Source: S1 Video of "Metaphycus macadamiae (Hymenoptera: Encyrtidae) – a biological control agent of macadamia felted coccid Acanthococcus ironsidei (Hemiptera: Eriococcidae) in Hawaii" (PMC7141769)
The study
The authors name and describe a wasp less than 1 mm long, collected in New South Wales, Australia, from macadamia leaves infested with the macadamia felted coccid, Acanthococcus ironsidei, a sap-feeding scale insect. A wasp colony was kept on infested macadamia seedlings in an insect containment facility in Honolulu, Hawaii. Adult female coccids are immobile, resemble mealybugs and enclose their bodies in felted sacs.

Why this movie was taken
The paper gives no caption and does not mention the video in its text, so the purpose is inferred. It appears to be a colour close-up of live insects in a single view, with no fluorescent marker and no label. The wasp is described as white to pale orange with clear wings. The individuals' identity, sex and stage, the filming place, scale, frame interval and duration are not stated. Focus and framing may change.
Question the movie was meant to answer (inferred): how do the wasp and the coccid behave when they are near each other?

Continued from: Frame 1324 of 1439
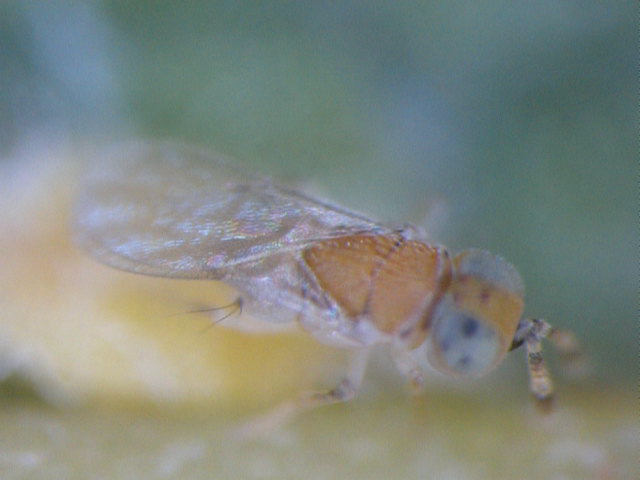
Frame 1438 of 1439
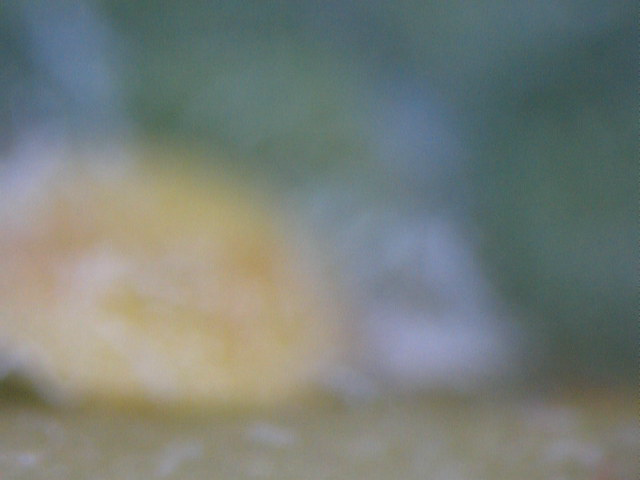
The wasp ends its rest and walks away from the coccid without a visible attack. It holds a low pose until about frame 1350, then its legs push the body up by roughly a quarter of the eye's height by 1357. By 1363 the body has dropped again and the antennae have opened from their folded posture, reaching forward and spread apart, one toward the plant. This probably marks a switch from rest to active sensing, with the antennae testing the path ahead by odour and touch.

By 1366 the wasp is moving forward with its antennae outstretched and a leg reaching ahead. Its head and thorax pass on at 1369-1378 with the wings folded the whole time, only the wing tips remain at 1384, and it is gone by 1387. The wings stay folded and the body stays low over the plant in successive frames, so it walks off and does not fly or jump. The whole exit takes under 30 frames after a long rest.

The coccid stays exactly in place as the wasp leaves and afterward, fully exposed and out of focus, with no visible response. A pale mass beside it, probably wax, is revealed. This supports the wasp having stood in front of the coccid. An attack before the movie began cannot be excluded.

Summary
A parasitoid wasp, probably a female *Metaphycus macadamiae*, shares a plant surface with a sap-feeding coccid, its probable host. Females of this species lay one egg in a young adult coccid and pierce immature ones to feed (PMC10607058). Here the wasp mostly rests in front of a plump, exposed coccid, facing away with wings folded. Four times its near foreleg reaches the mouth and is drawn back beneath the neck (202-232, 394-409, 592-616, 916-940), most likely grooming. In the second bout a curled thread, probably coccid wax, passes from the foot to the mouth; in the third it disappears as the foot passes. The near middle leg is held folded at the start and again from 280 to about 361. Between bouts the body sinks slowly by 574, drops quickly by 778, bobs twice (about 1030-1108), and rises and sinks more slowly (1144-1324), on nearly fixed footholds. By 1363 its antennae spread forward; it walks off and is gone by 1387. The coccid, probably anchored by feeding, shows no visible response. With no frame interval and many repeated frames, true speeds are unknown.

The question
The movie answers the question partly. It clearly shows one wasp tolerating close proximity, grooming there and then walking away without a visible attack; the coccid remains alone at 1438. No antennal drumming on the coccid, forward-swung abdomen or ovipositor is visible; the rod beneath the abdomen is a hind leg. By contrast, in the related *Microterys flavus* an attacking female skims the host with both antennae and raises her thorax to drill (PMC12376389), and in the paper's other movie (S2) a similar wasp stands on an exposed insect with its antennae reaching down over it. The coccid shows no visible defence, but it is often blurred or hidden, so small reactions could be missed. The wasp's pale colour suggests a female, since males are dark (PMC10607058), but her egg load and earlier behaviour are unknown, and an attack before filming remains possible. One encounter cannot show whether this coccid was rejected, already parasitised, or simply not noticed.

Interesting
1. A curled thread rides on the foreleg (388-394), is left at the mouth (397-409) and vanishes as the foreleg sweeps past (601-604). Coccid wax may foul small parasitoids and cost them cleaning time. Confidence in the transfer is fairly high, and in the thread being wax moderate. High-speed filming of wasps with and without wax exposure, counting foreleg strokes, would test this.

2. The wasp bobs on planted legs (about 1036, 1066, 1189-1234 and 1357), the last time just before its antennae spread at 1363 and it walks off. Such push-ups might reset the stance or prepare for walking. Confidence in the movement is high, but its meaning is uncertain. Tracking many departures, with host odour or clean air, would show whether bobbing or antennal spreading predicts walking.

3. Long bristles project from the cercal plates on probably both flanks (118, 574, 937). They might detect touch or air movement behind a resting wasp, or help position the abdomen during egg-laying. Confidence in the structure is high and in its function low. Trimming the bristles, then testing air-puff responses and oviposition accuracy, would separate these roles.

